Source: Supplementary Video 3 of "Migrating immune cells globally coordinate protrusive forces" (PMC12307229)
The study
The authors film mouse dendritic cells (grown from immortalized blood progenitors, matured with LPS) crawling towards the chemokine CCL19 in confined spaces, and study how the cells arrange their actin and organelles.

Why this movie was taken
To look at actin in cells squeezed between a coverslip and agarose, with and without the means to adhere. TIRF imaging shows the zone close to the coverslip, one image per second. Part 1: one cell with LifeAct-mCherry (actin) and VASP-GFP (a focal adhesion protein); left, merge (actin red, VASP cyan); middle, actin only; right, VASP only; in the single channels, darker means more signal. Scale bar 10 µm. Part 2: two LifeAct-eGFP cells (actin, black) on a coverslip coated with PEG to prevent adhesion. Part 3: LifeAct-eGFP cells lacking talin 1 (Tln1−/−), a protein linked to adhesion, on uncoated glass. It is unsure whether the last two-panel view (scale bar 20 µm) is part 2 or 3. The printed clock is in seconds and probably restarts in each part. Any red or cyan arrows were added by the authors.

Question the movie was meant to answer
How are actin and VASP distributed in these moving cells, and does the actin distribution depend on adhesion?

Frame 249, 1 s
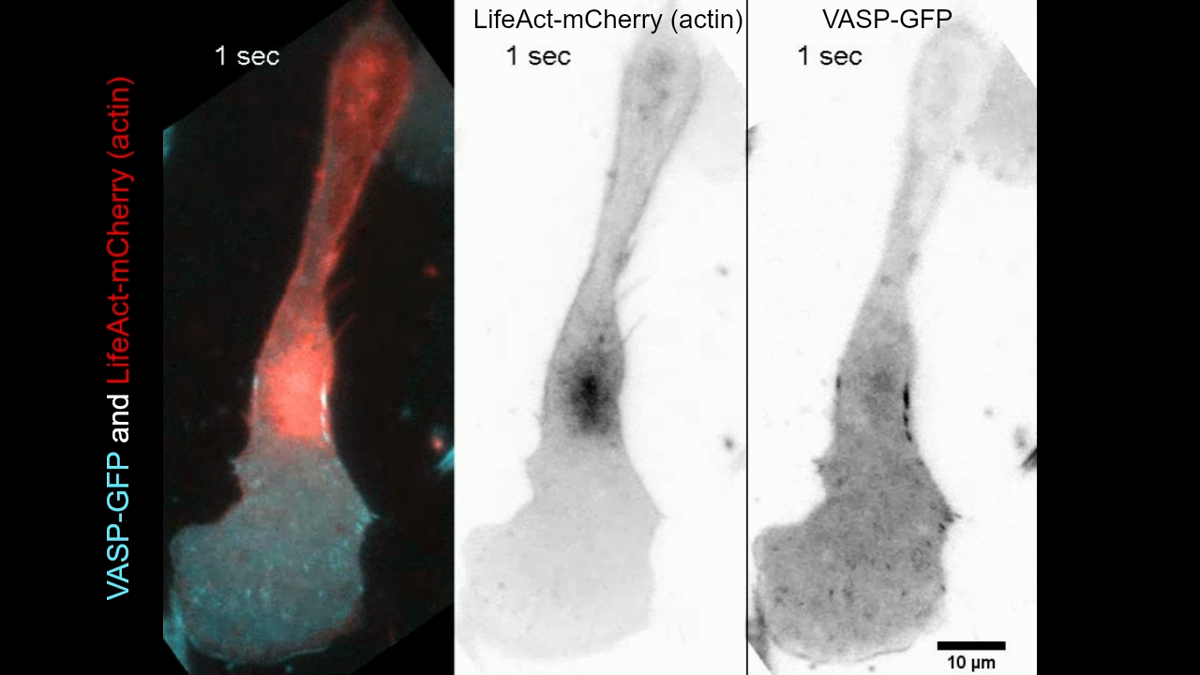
A mature dendritic cell, squeezed between glass and agarose, is crawling up a CCL19 gradient, which it senses through the receptor CCR7. In such cells, actin polymerization normally pushes out a flat front while myosin contraction squeezes and pulls in the rear. Integrins linked to actin by talin can give grip, though other work shows that confined leukocytes can also move without it. VASP promotes actin filament elongation and gathers at adhesions and protruding edges, so its clusters hint at where this cell grips and pushes. The later parts remove adhesion, by PEG coating or talin 1 loss, to test whether actin organization depends on it.

The cell is already strongly polarized, with a broad, thin sheet, probably its front, and a narrow neck leading to a rounded tail that may hold the nucleus. Fine filaments beside the neck are probably retraction fibres. Near the coverslip, LifeAct is densest not at the front edge but in a central pool just behind the sheet, suggesting that actin there may be doing something other than pushing the edge. VASP instead forms short streaks along the flanks beside this pool, likely adhesions, small dots across the sheet, and a thin line along the sheet's leading margin, where filaments are probably being elongated. TIRF favours membrane pressed to the glass, so close contact could exaggerate the pool. One frame cannot show whether it persists or pulses.

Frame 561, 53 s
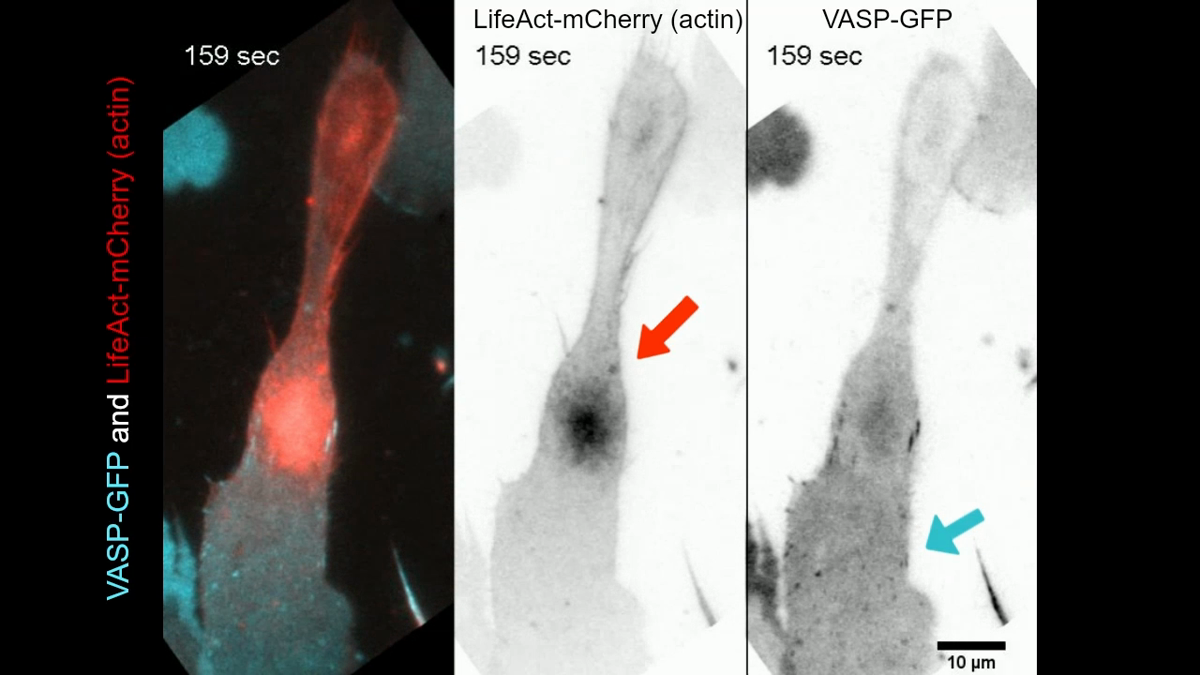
The cell keeps its layout while crawling, and the thin sheet is confirmed as its front. Against fixed debris, the actin pool advances roughly 16 µm in 158 s, about 6 µm/min (the view was re-centred partway, hiding some of this), and the tail keeps pace. The pool's outline and density vary but it is present throughout, so a passing contact is unlikely. Because it travels with the cell, it is probably continually rebuilt actin rather than a patch anchored to the glass. It may brace the cell body against the agarose, though nothing here measures force.

The VASP streaks behave quite differently: they stay almost fixed to the glass, sliding only about 2-3 µm, while the pool moves past them. On the flank with the strongest streaks, those present at the start fade one after another from the rear between about 30 and 110 s, and others further forward strengthen in turn; the opposite flank also gains streaks. This is how adhesions behave when they mature ahead and are released behind, so the streaks flank the pool by being replaced, not carried. The leading sheet loses its broad side lobe and straightens. Until it leaves the view, its advancing margin carries a thin line of VASP but little LifeAct, so VASP marks an edge where dense actin does not build up near the glass.

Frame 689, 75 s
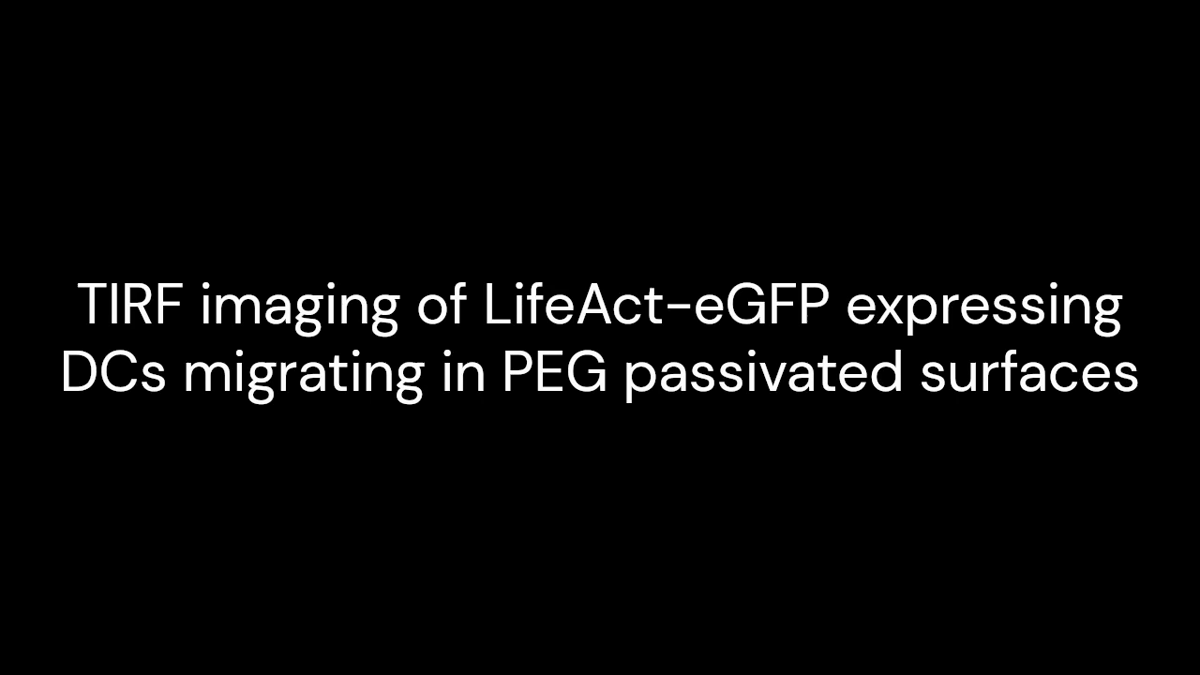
No cell is visible over this interval: a title card opens part 2, in which dendritic cells crawl over PEG-coated glass, so there is no new behaviour to interpret yet. PEG is a water-rich polymer layer that keeps proteins from sticking to the glass, leaving integrins little to bind. The agarose should still press the cells flat, so the treatment mainly separates grip from squeezing.

In part 1, the central actin pool lay between flanking VASP streaks, so adhesions could have been organizing it. If so, the pool should weaken, scatter or lose its position on PEG. If confinement or the cell's own polarity maintains it, a similar pool should persist behind the front and travel with the cell. These cells carry only the LifeAct reporter, so loss of VASP-marked adhesions cannot be checked directly here.

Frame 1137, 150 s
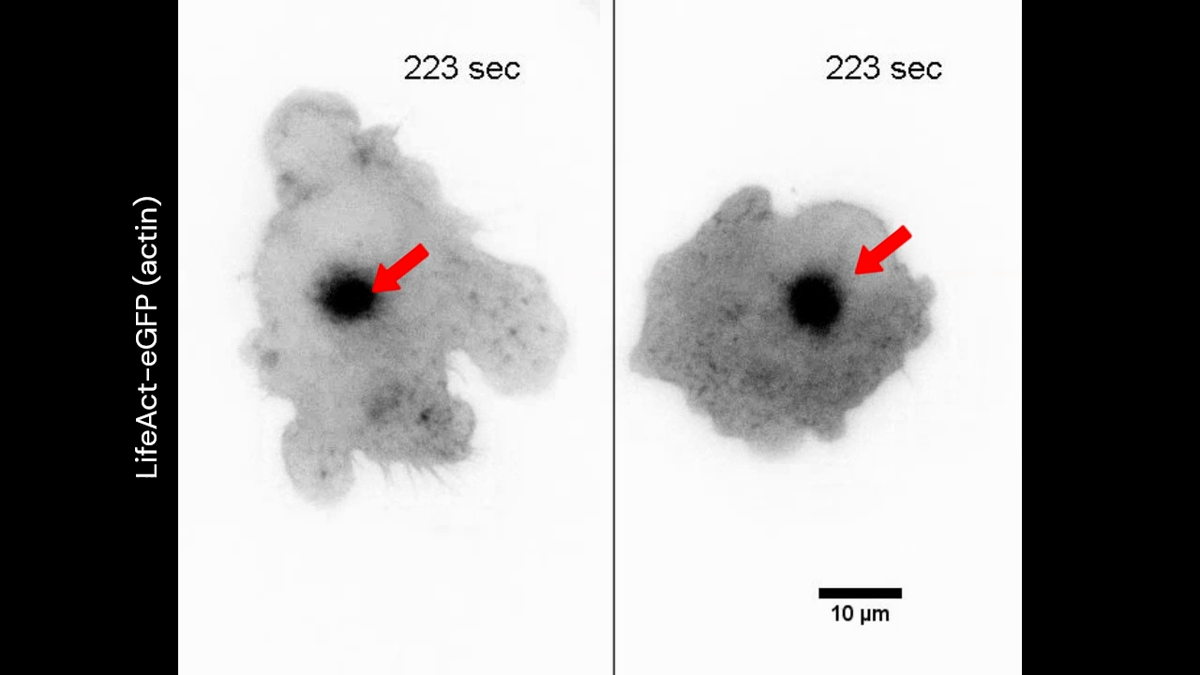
Both dendritic cells keep a dense actin pool within the cell body on PEG, so strong adhesion is probably not needed to build or position it. In each cell one compact LifeAct focus lasts from 3 to 223 s. The left cell's focus grows from about 4 to 7 µm across by 111 s and then roughly holds, so actin probably accumulates there. This weakens the idea that flanking adhesions organize the pool and favours confinement or internal polarity. In neutrophils squeezed between epithelial cells, confinement induces a central actin network that depends on Cdc42 and WASP and pushes outward (PMC12889812); a similar response is possible here.

Around the pool, the cells extend and withdraw pale, rounded lobes in several directions. The right cell loses one broad lobe and forms others elsewhere before becoming more compact. Neither pool shifts more than about 3 µm, so unlike the part 1 cell these remodel without clear net travel, possibly for lack of grip. Fine filaments along the left cell's edge could be retraction fibres, so some residual sticking cannot be excluded.

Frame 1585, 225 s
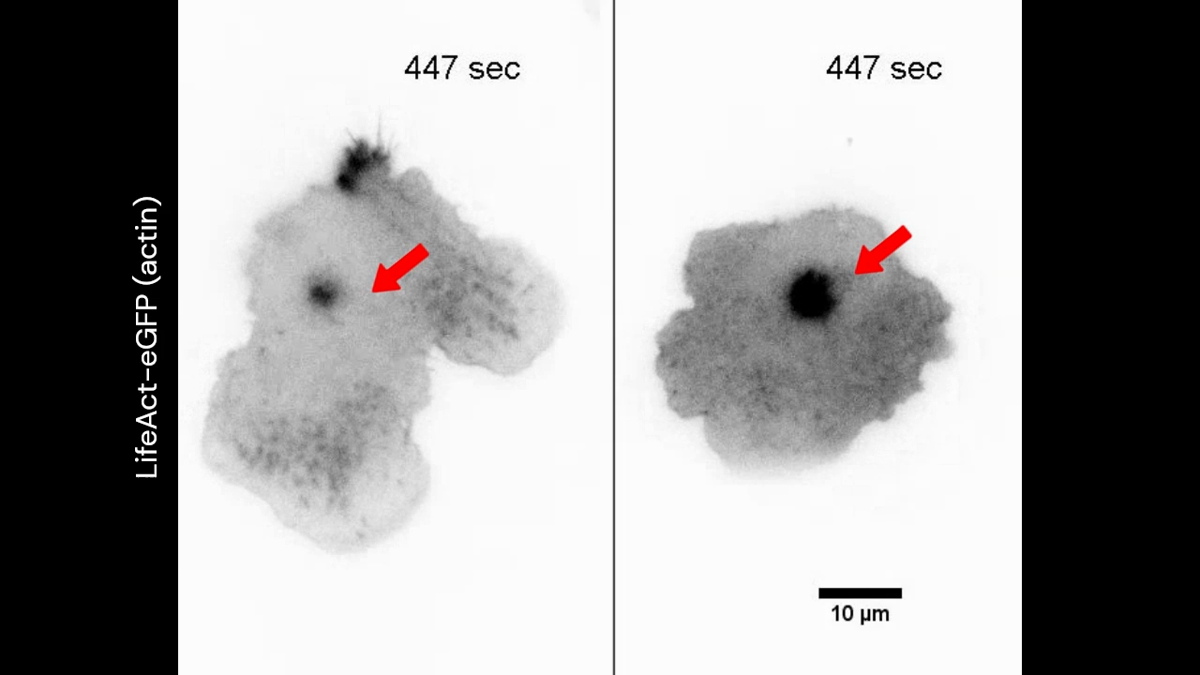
The two PEG cells now diverge: the right cell keeps a dense central actin pool to 447 s, narrowing only from about 7.5 to 6 µm, while the left cell's shrinks from about 7 to 3 µm across, mostly after 300 s. Photobleaching alone is unlikely, because LifeAct rises elsewhere in the left cell. Its actin may be turning over faster than it is rebuilt, or lifting out of the TIRF zone as load falls. Adhesion therefore still seems unnecessary to form the pool, but its size can be adjusted without strong grip.

Meanwhile the left cell withdraws one lobe into a dense, spiky actin cluster, probably by contraction, and spreads a broad lobe at the opposite end, so the cell's centre shifts about 5 µm that way. This may be the start of polarization, though the pool itself moves only about 3 µm, and not in the same direction. In both cells some new lobes are pale and smooth-edged, with actin speckles behind them. That fits pressure-driven, bleb-like expansion leaving old cortex behind, although weak actin-driven protrusion is also possible.

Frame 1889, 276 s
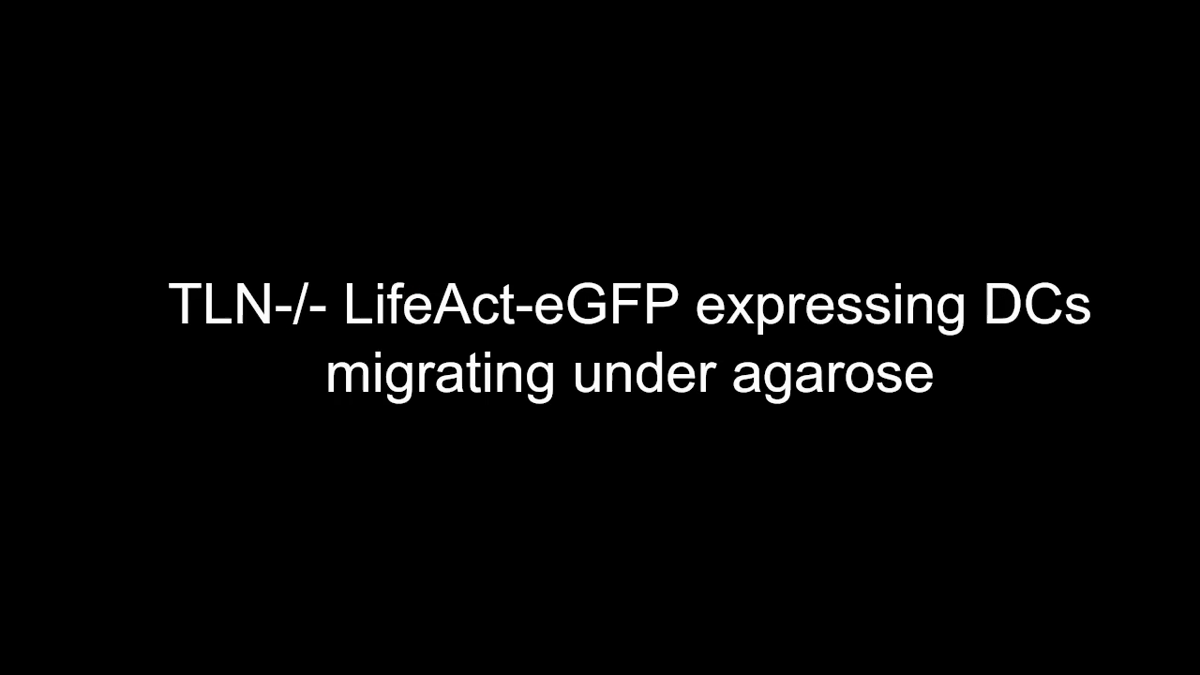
The left PEG cell partly rebuilds its actin pool: the LifeAct focus reaches its low near 460 s, at only about 2 µm across, stays small and loose until about 500 s, then grows and densifies to between 4 and 5 µm by the end near 598 s. The pool can therefore fade and recover with little adhesion. The right cell's stays dense and regrows from about 6 to 7 µm. Both pools shift by about 3 µm or less as the outline is remodelled, but the left one now lies 7-8 µm from the cell's centre, because the body has spread away from it.

The left cell's side lobe extends until about 500 s and then withdraws, leaving a filament-fringed edge, while a pale lobe with actin speckles behind it grows next to it. The cell's centre shifts about 5 µm further in the direction it had begun to spread, and the pool moves roughly the same way, so slow polarization remains possible. In the right cell two lobes are absorbed and others form, shifting the outline back and forth, so its protrusions still compete, perhaps because poor grip or weak guidance lets none win.

The title card now opens part 3, on talin 1-deficient cells. Talin activates integrins and links them to actin, so its loss disrupts grip from inside the cell. A persistent pool there would strengthen the case that adhesion is dispensable.

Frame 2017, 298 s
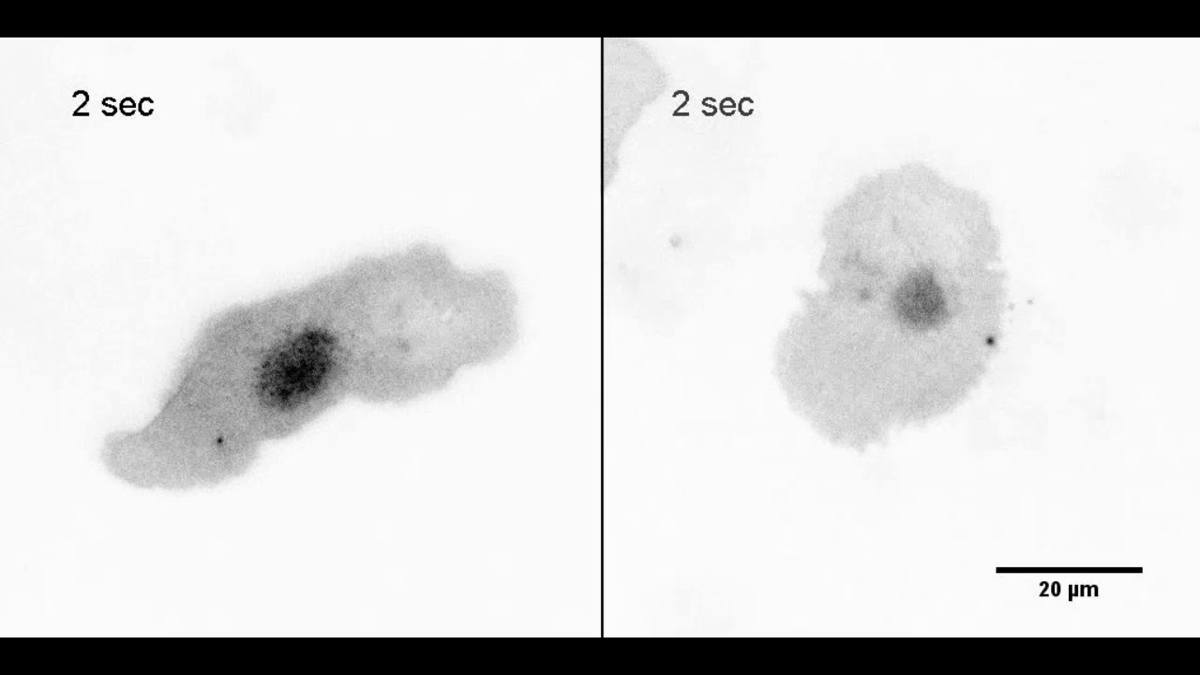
Talin 1-deficient dendritic cells, which this view most likely shows because it follows their title card, still build a central actin pool. LifeAct is concentrated in one compact zone in each cell, about 12 by 8 µm in the elongated left cell and 7-8 µm across in the rounder right one, while the edges carry little. Together with the PEG cells, this makes talin-dependent grip an unlikely requirement for forming the pool: blocking adhesion from outside or inside the cell leaves a similar arrangement. Both treatments keep the agarose load, so confinement remains a plausible trigger, though it is not varied here.

Each pool lies beside a paler, rounded zone, in the broad end of the left cell and at one end of the right. This is probably the nucleus, since in other cells of this study a stained nucleus sits directly behind the pool. If so, the left cell's narrow end is its likely front. The left pool is granular, as if made of many small actin puncta, and the right cell has a looser group of puncta beside its pool; both would suit dispersed Arp2/3-driven assembly better than contractile bundles. Talin 2 or non-specific sticking could leave some grip. This opening frame cannot show whether the cells migrate or their pools persist.

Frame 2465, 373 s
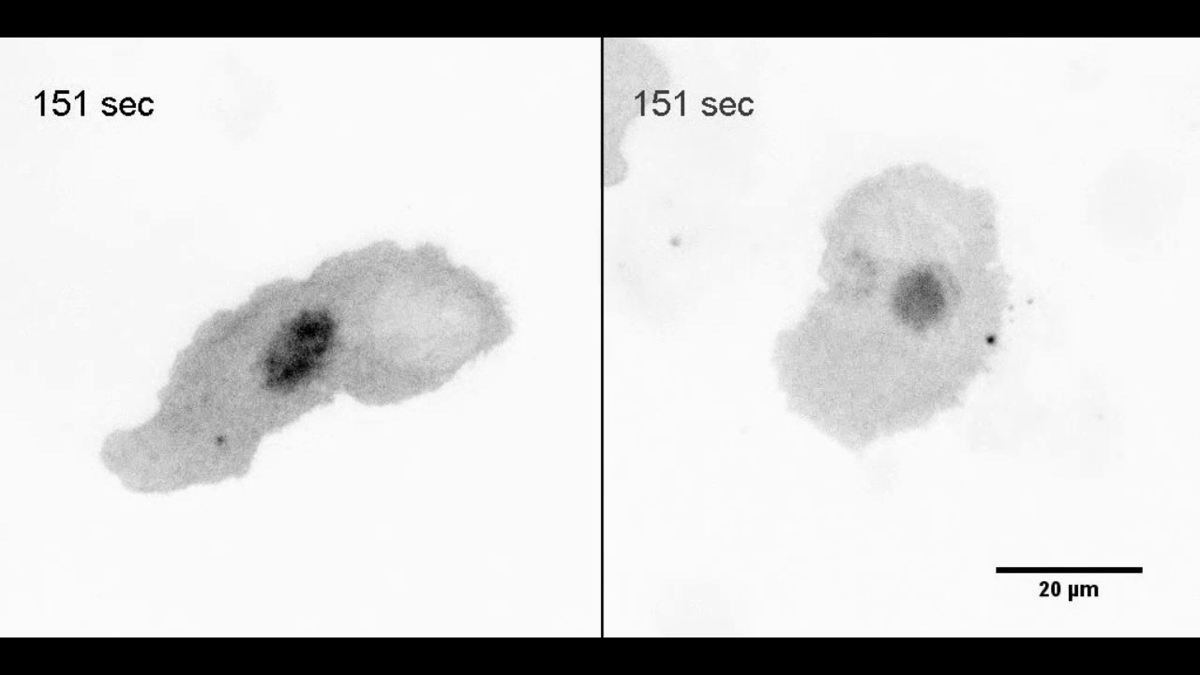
The central actin pool persists in both cells, most likely the talin 1-deficient ones, so it is maintained as well as formed when talin-dependent grip is reduced. From 2 to 151 s the left LifeAct pool narrows slightly and drifts about 2.5 µm, while the right one stays put at about 7 µm across. The left pool's outline loosens and tightens, and its dense grains rearrange, consistent with local actin assembly and disassembly inside a stable zone. Single grains cannot be tracked at this spacing, so turnover is inferred.

Neither cell travels appreciably, so the pool does not need ongoing migration. Talin loss need not explain this stillness, since other work shows that talin-deficient dendritic cells can migrate under confinement. The left cell pushes out small, shallow lobes along one flank while its broad end becomes finely fringed, though sharper focus may exaggerate this. These edges stay low in LifeAct, so the cell remodels its margin without dispersing the central pool.

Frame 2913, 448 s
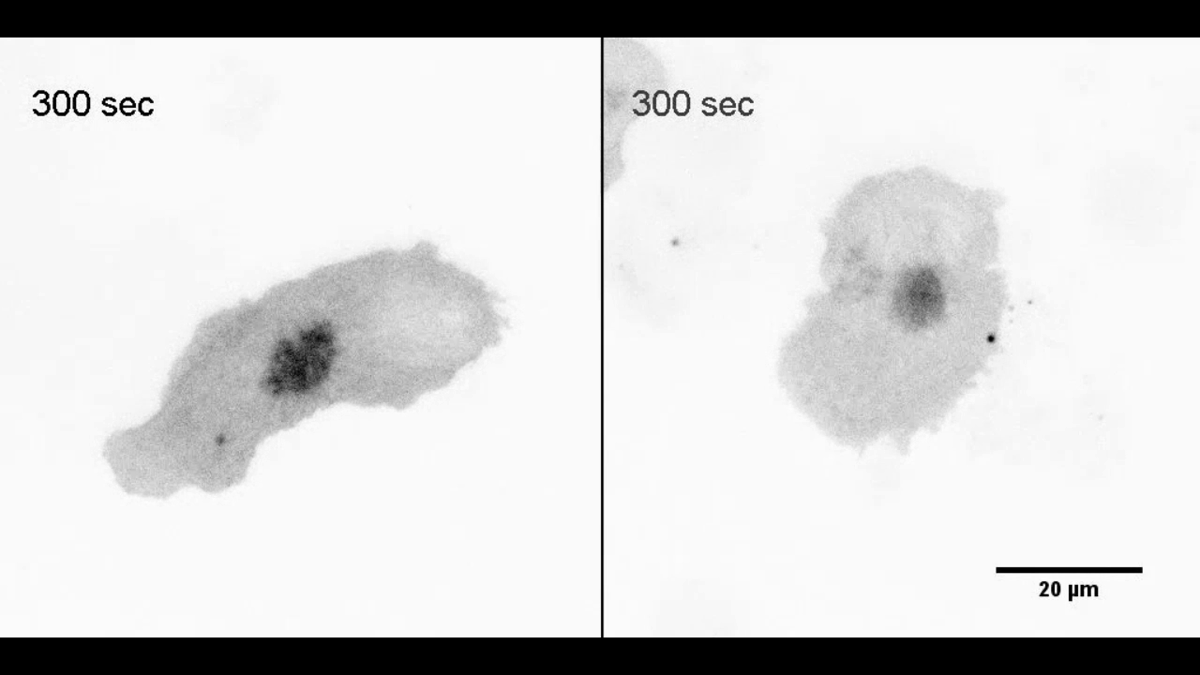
Both cells, most likely talin 1-deficient, still hold their central actin pool after a full 300 s. Actin networks in other motile cells typically turn over in seconds to a few minutes, so the pool is probably being rebuilt continually within one zone. In the left cell, the LifeAct pool loosens toward the narrow end by 226 s, regathers into a shorter patch by about 250 s and ends more ragged and lobed. Its centre moves about 1.5-2 µm, back toward where it lay at the start, so the earlier drift was a wander around a site rather than steady movement. The right cell's pool stays about 7-8 µm across; its LifeAct drops by only about a tenth, too little to interpret.

The left cell also carries a tiny LifeAct spot near its narrow end that fades almost to background near 170 s and returns at exactly the same position, possibly a small, long-lived site of actin assembly whose density varies. Both cells adjust only their margins: the left cell smooths its flank and draws in its broad end slightly, while the right cell gains spikes along the margin farthest from its probable nucleus. Those spikes could be retraction fibres, so residual sticking remains possible. Neither cell travels.

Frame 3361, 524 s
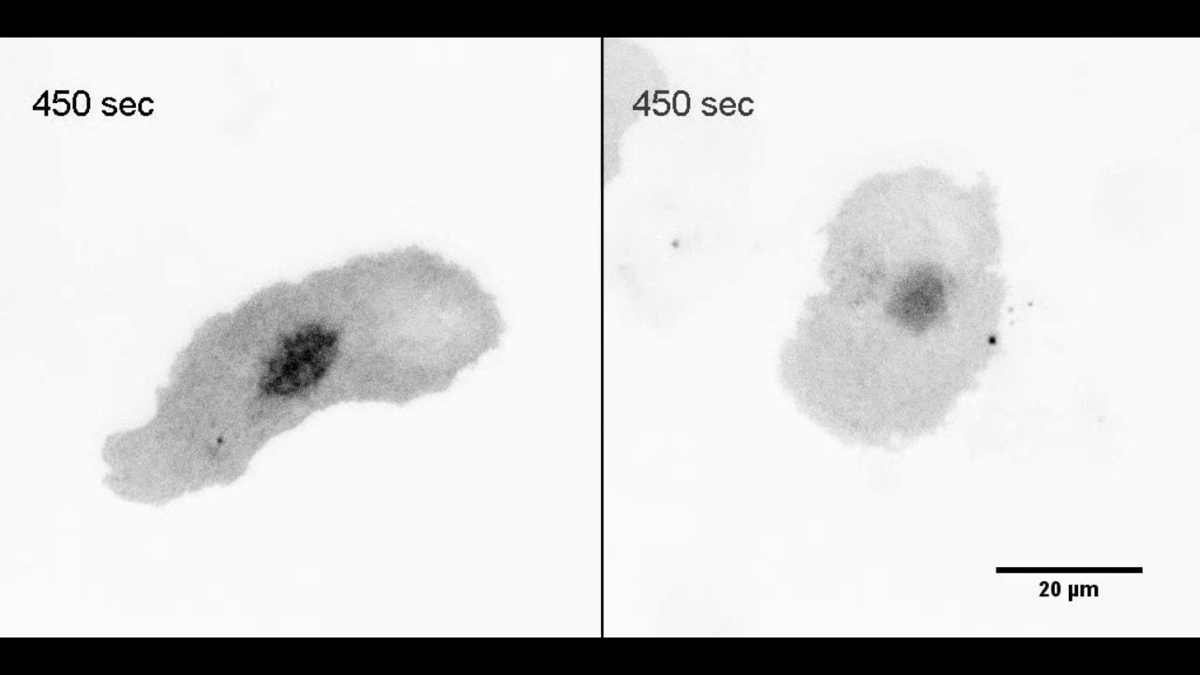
The central actin pool holds its site for another 150 s in both cells, most likely the talin 1-deficient ones, so it now has lasted 450 s without strong adhesion or travel. In the left cell, the ragged, lobed LifeAct pool consolidates into a smoother, elongated patch by about 400 s, while its centre ends within 1 µm of where it began. This repeats the earlier loosening and regathering, suggesting that local assembly and loss of actin balance around a fixed site. The right cell's pool barely changes in outline and regains the small amount of LifeAct it had lost, which bleaching could not do.

The left cell's tiny LifeAct spot fades almost to background between about 315 and 335 s, is clear again by 349 s and strongest near 360 s, then weakens and recovers, always at the same place. This fits one lasting actin site whose density rises and falls, although membrane moving in and out of the TIRF zone could look similar.

Margins still remodel slowly: the left cell flattens a flank bulge and notches its narrow end, while the right cell loses most of its spikes. Any residual sticking there was probably weak or temporary.

